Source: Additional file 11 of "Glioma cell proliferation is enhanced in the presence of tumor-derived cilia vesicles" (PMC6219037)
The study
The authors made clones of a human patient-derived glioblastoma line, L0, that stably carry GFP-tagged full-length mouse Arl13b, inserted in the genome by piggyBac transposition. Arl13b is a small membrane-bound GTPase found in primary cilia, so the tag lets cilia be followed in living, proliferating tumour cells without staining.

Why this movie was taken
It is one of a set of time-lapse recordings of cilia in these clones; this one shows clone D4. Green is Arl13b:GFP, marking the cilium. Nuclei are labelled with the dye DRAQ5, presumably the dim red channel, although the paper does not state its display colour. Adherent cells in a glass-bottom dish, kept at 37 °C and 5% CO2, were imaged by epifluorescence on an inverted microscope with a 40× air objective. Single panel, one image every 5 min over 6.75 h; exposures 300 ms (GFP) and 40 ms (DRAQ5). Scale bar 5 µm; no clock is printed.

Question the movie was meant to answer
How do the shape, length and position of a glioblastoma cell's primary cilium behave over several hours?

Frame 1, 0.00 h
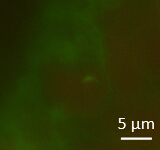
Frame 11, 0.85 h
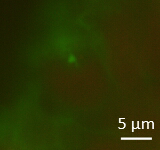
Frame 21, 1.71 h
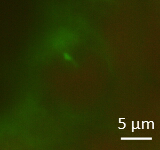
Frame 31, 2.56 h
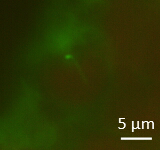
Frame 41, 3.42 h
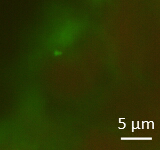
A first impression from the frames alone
The far end of the strand and the later streaks lie near the place where the cilium first sat, which suggests a fixed base there. Frames: by my estimate from the contact sheets, the far end of the thin Arl13b:GFP process at 2.48 to 2.65 h lies about 1 µm from the rod seen at 0.00 h. After the break the strand's far end stayed put, and dim streaks later recur in the same neighbourhood (for example 4.61 and 5.13 h). Meanwhile the bright body moved about 4 µm away. Inference: the basal body may have stayed near the starting site while a swollen free end swept and then stretched away on a dim shaft. The early 'repositioning' would then be movement of the tip, and the break would be loss of that tip with a rooted shaft left behind. The notes treat these sites separately and never compare the first and last positions. A moving bulb that trails a membrane tether stuck at its old site would give the same geometry.

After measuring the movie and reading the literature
Cilium loses its tip; no fixed base shown
In one tumour cell, the dim strand left when a cilium lost its bright tip lay near where the cilium was first seen, but the strand's visible end had first travelled about 4 micrometres away and come back, so the film does not show a base that stayed put.

The question was whether this glioblastoma cilium was rooted at one place throughout, so that its early move was only a swollen tip sweeping on a dim shaft. Everything here is one cell and one break, without a centriole marker.

The decisive measurement went against a fixed base. Frame 1 already shows a body with a tail. By frame 11 the tail's visible end had moved 4.2 µm, or 3.5 µm relative to the nucleus, together with the body. All 4 detection thresholds give 4.2-4.4 µm in the image. It came back only as the strand lengthened to about 5.5 µm. The first reader compared the beginning with 2.5 h and missed the excursion. Averaging along the line to the starting place found no concealed shaft, though it readily finds the visible strand. A very faint or defocused shaft could escape.

Other movies also give no rule. In file 10 the far end stays within about 1 µm in the usable frames while the bulb travels about 15 µm. In file 9 the far end scatters by 4.1 µm against 1.5 µm for the bulb, and in file 12 by 3.2 against 1.8 µm (three mis-traced frames in file 12, drift uncorrected). So 1 of 3 fits.

Part of the reading does hold. The bright body is most likely the tip: fixed D4 cells carry the bulb opposite PCM1 or at the end of a tubulin-positive shaft, and 3 of 5 opened movies show a bulb leaving a persisting dim shaft. Here the break falls between frames 32 and 33. For the next 8 frames the strand's far end is quieter than its other end, 0.46 against 1.11 µm, and at 9 of 9 settings. That is what a rooted rod would do, but the root itself is inferred.

The match to the starting site is weak. Nearness to the first body vanishes after nuclear correction (2.2 µm), while nearness to the first tail end appears (0.8 µm), and 17-18% of random points over the nucleus fall within 1.5 µm of that body. After frame 41 a pivot is doubtful, the weakest streaks overlap a control region's scores, and the streaks in frames 63-68 may be another structure.

The source paper already reports this movie as excision of a vesicle about 1 µm long, and Fig. 4i plots budding in about 2% of D4 cilia. PMC8789910 describes tip loss leaving a shortened cilium; PMC6699714 used the centrosome marker that would settle this. What remains is an ordinary tip excision whose base is unmarked; cause and mechanism are untested.

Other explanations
1. FIXED BASE AT THE STARTING SITE (first reader), about 15%. For: frame-32 and frame-1 far ends agree within 0.8 µm nucleus-corrected; pivot in frames 33-40; file 10 shows a steady far end. Against: 3.5-4.2 µm excursion of the visible far end with the body, no hidden shaft, and the far end moves more than the bulb in files 9 and 12. Survives only if the proximal shaft was too dim or out of focus in frames 3-25.

2. BRIGHT BODY IS THE BASE beside the bright patch and the strand is a growing end that is shed, about 10%. For: the body stays beside the patch, and lengthening comes with far-end displacement. Against: bulb is the tip in fixed D4 cells and in files 9, 10, 12; the strand stays for a long time.

3. MOVING BULB TRAILING A MEMBRANE TETHER, about 5%. Not excluded without an axoneme marker. Against: the strand stands as a rod after the break.

4. LATE STREAKS ARE ANOTHER STRUCTURE (membrane fold, other cilium), about 40% for frames 63-80 only; compatible with the other readings. For: long, faint, differently oriented, with similar linear edges nearby.

5. NOISE OR STAGE DRIFT. Rejected for the main strand: pre-break interior scores 0, and the nucleus moves about 0.7 µm by frame 11 while the cilium moves over 4 µm. Not rejected for the weakest late streaks.

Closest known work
PMC6219037 (source, opened): reports this very excision; file 10 is the nearest geometry. It does not track the base.
PMC8789910 (opened passages): swelling, then a vesicle leaves the distal tip and a shortened cilium remains, in NIH3T3 after PIP2 synthesis. Same order of events; induced, different cells.
PMC6699714 (opened passages): cilium loss with a live centrosome marker in IMCD3; whole-cilium shedding predominates. Has the marker missing here.
PMC11724091 (abstract only): actin-dependent ciliary ectocytosis in BBSome-deficient cells.
PMC5382789: tried, not in the open collection.
Left as new: only a 40-min pivot of one leftover strand and an early excursion of its visible end, neither tied to a base.

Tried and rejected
Nuclear drift correction (does not make the far end stationary). Hidden-shaft averaging (nothing; control works). Random-position null: 8% of points over the nucleus fall within 1 µm of the frame-1 body, 17-18% within 1.5 µm, so one coincidence is weak. Pivot test over 9 settings (holds in frames 33-40 only; the p values are descriptive, since ends were sorted by position and frames are not independent). First sister-movie trace was faulty and was rerun with overlays: usable in 14 of 14 sampled frames of file 9, 13 of 16 of file 12 and about 8 of 15 of file 10; drift uncorrected in all three.

